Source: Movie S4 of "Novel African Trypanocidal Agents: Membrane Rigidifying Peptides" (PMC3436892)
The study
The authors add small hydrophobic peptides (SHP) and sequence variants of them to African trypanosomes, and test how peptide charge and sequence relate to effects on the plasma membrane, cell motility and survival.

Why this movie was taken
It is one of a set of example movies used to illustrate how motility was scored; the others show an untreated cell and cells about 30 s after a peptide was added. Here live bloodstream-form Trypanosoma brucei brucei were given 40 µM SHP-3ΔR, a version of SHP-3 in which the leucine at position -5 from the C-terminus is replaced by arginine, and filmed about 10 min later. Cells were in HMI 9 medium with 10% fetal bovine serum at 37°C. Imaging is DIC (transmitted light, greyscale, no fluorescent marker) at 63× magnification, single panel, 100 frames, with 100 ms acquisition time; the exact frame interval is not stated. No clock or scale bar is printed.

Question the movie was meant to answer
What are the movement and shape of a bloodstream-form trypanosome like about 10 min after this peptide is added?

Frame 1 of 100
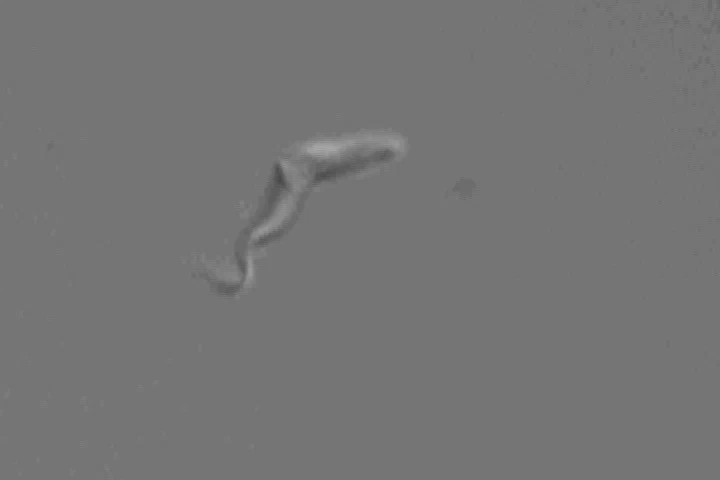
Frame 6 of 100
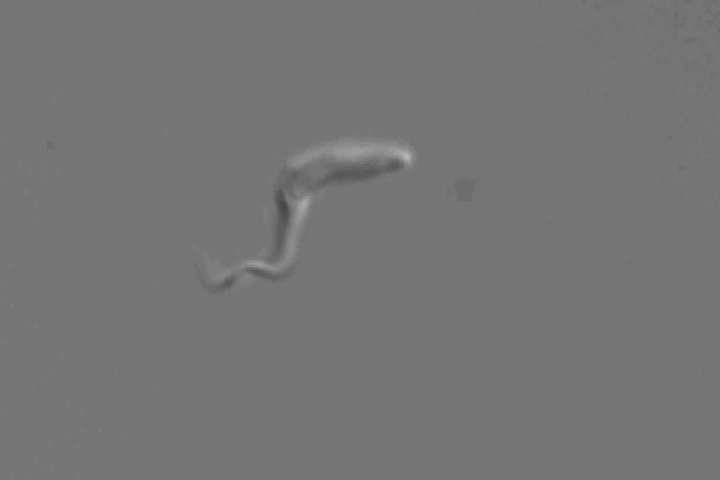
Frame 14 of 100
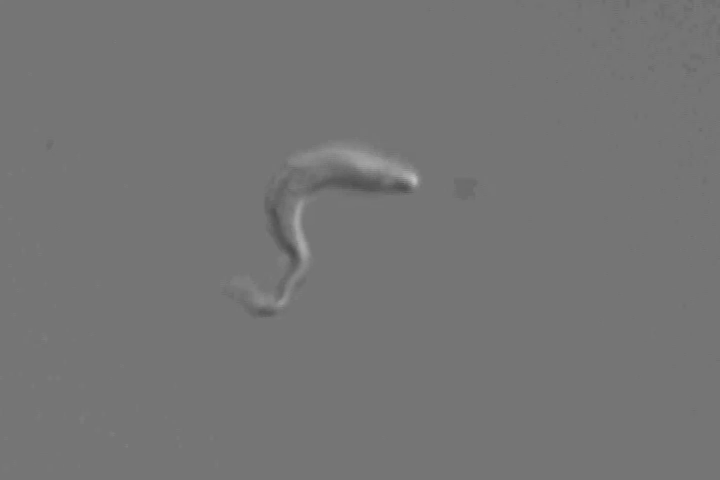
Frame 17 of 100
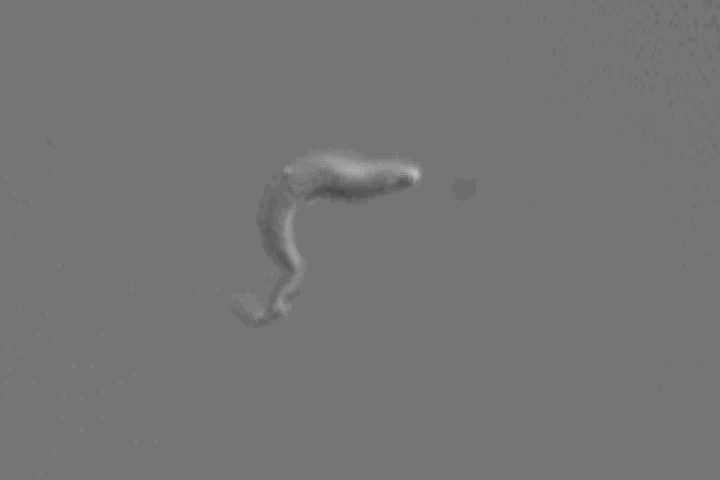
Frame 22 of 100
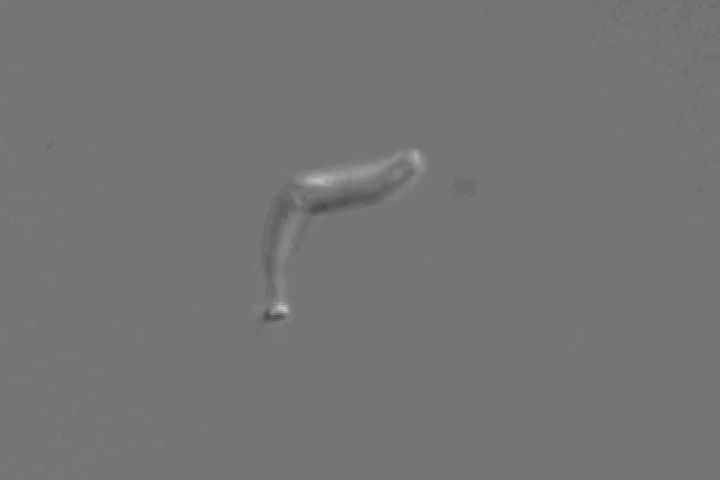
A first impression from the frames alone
A very slow base-to-tip migration of a pair of body corners takes about the whole movie, beneath a faster posture cycle. Seen: the midbody corner lies about one posterior-segment length from the tip in frames 1-22. It then moves toward the anterior end (frames 40, 60, 63) and is the elbow at the base of the free flagellum by frames 85-94. A second corner starts as a slight upturn of the blunt end (frames 22, 39-40) and moves forward step by step (60, 71, 81, 87, 94). By frame 100 it sits about as far from the tip as the first corner did in frame 1. The stretch between the two corners keeps a roughly constant length of about half the in-focus body, although tilt affects this. Frame 100 therefore resembles frame 1 with the posterior segment pointing a different way. The shape has advanced by about one corner in roughly 100 frames, several times slower than the 17-21 frame recurrence of postures. The notes describe separate bend events but not this single slow progression. Established knowledge: a trypanosome rotates about its long axis as its helically attached flagellum beats, and rotation is slower than the beat. Inference: the fast cycle may be the slowed beat and the slow one the body rotation it causes. If so, both could be slowed together with the geometry of swimming kept, which would suggest a drive or drag change rather than loss of wave organisation. A slowly creeping, nearly locked body bend is the alternative.

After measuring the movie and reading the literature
Slowed trypanosome slowly turns beneath its beat
In one peptide-treated trypanosome whose movement has become very slow, quick bends run along the body about every 20 frames while the average bend creeps towards the front and reverses direction over about 100 frames, as could happen if the cell slowly rolls as it beats.

The tests that would settle this could not be run. There is no surface mark, no 3D view, no second treated cell, and the three other movies are sampled too coarsely. What follows concerns one cell in one movie, over less than one slow cycle.

This trypanosome, filmed about ten minutes after a killing peptide, moves slowly enough to follow its bends: consecutive frames correlate at 0.81, against 0.21-0.45 in the other movies. The first reader proposed that a pair of body corners creeps from the blunt posterior end to the flagellum, beneath a faster cycle.

Both rates are seen in a curvature kymograph. Seven of ten followed bends run towards the front at 4.7-8.5 px per frame, two are slower and one was lost. They recur about every 20 frames, irregularly. When the fast cycle is averaged out, the main bend still moves from about 100 to 210 px from the posterior tip, in six of eight steps forward, and a bend of opposite sign moves from 44 to 114 px. Hand-guided traces give 1.3-1.6 px per frame. The corner passes from wide to narrow body, so it is not a fixed fold.

One continuous corner is not seen. Corner 1 jumps back between frames 64 and 67, and the elbow of frames 85-91 forms after the body has straightened. An automatic fit gave a sawtooth. The slow advance is an envelope of fast bends.

What is the slow component? The averaged bend reverses sign at five of six positions along the body, though not at 50 px until the very end, and between the two flat S shapes the posterior end points along the viewing axis. I infer, at about even odds, that a curved body made about half a turn during about five beats, or 36-40 degrees per beat. Normal cells turn about 60 degrees per beat, or 5-8 beats per turn, so the ratio is similar but not preserved. A real slow bending wave, or passive tumbling of a cell that drifts mostly sideways, remains possible. The cause is untested.

The source paper calls such motility "constricted" and plots how many cells show it. Body rotation driven by beating and base-to-tip beats are known. What is left as new is a possible beat-to-turn ratio in one very slow, peptide-treated cell. A marked flagellum and fast 3D imaging of many treated cells would decide.

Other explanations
(a) A slow bending wave that truly travels along the body beneath the beat: about 0.28. For: the bend passes from wide to narrow body and the new bend starts near the tip. Against: bends pass through the viewing axis; but a rotating helix and a helical wave look alike in one focal plane, so this is not excluded.
(b) Passive tilting or tumbling of the whole cell: about 0.15. For: the centroid drifts about 154 px, mostly sideways to the axis (biased because the out-of-focus anterior is lost), while the dark speck stays still, and the cell leaves focus. Against: bends change position along the body.
(c) Slow shift only from the choice of frames: about 0.05 for all of it. The 20-frame averages still move, but no shuffled-frame null was run. For the claimed continuity of corner 1 across frames 60-91 this rival is correct.
(d) Aliasing by the 100 ms frame time: about 0.02. Smooth consecutive frames speak against it.

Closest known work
Nearest: PMC3499580 (passages opened). T. brucei turns 60+/-5 degrees per beat; base-to-tip beats at 13 Hz move it backward with rotation. Same: a slow turn beneath a faster beat, and base-to-tip bends. Left as new: a possible ratio of 36-40 degrees per beat in one peptide-treated cell, beating at no more than about 0.5 Hz if frames are at least 100 ms apart.
PMC4752354 (passages opened): T. brucei makes several base-to-tip beats at 5 Hz in an obstacle-free area, so base-to-tip beating in open medium is not new.
PMC4288712 (passages opened): simulated rotation; beats per turn depend on beat frequency and viscosity through the sperm number, so a changed ratio at low frequency is not surprising.
PMC12136433 (passages opened): 20.5 Hz beat, 2.7 Hz rotation.
PMC9536576 (passages opened): 5-8 beats per turn; LC2 overexpression gives slow, futile beating.
No opened passage gives a beat-to-turn ratio for drug- or peptide-slowed cells; the search was limited.

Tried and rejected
Automatic two-segment vertex fit: a 91-156 px sawtooth at the fast period; its anterior end wandered, so it was not used for speed, but it speaks against a steadily moving corner. First width measurement was contaminated at bends; repeated, using flanks only. Ridge following used seeds chosen by eye and a forward-biased step; the seed at frame 78 failed, so that late elbow rests on the frames and the strongest-bend list. Aliasing and repeated frames tested and rejected. Fixed fold rejected by body width. Comparison with the other movies failed because of their sampling. An earlier idea that base-to-tip beating in open medium is unusual was dropped.

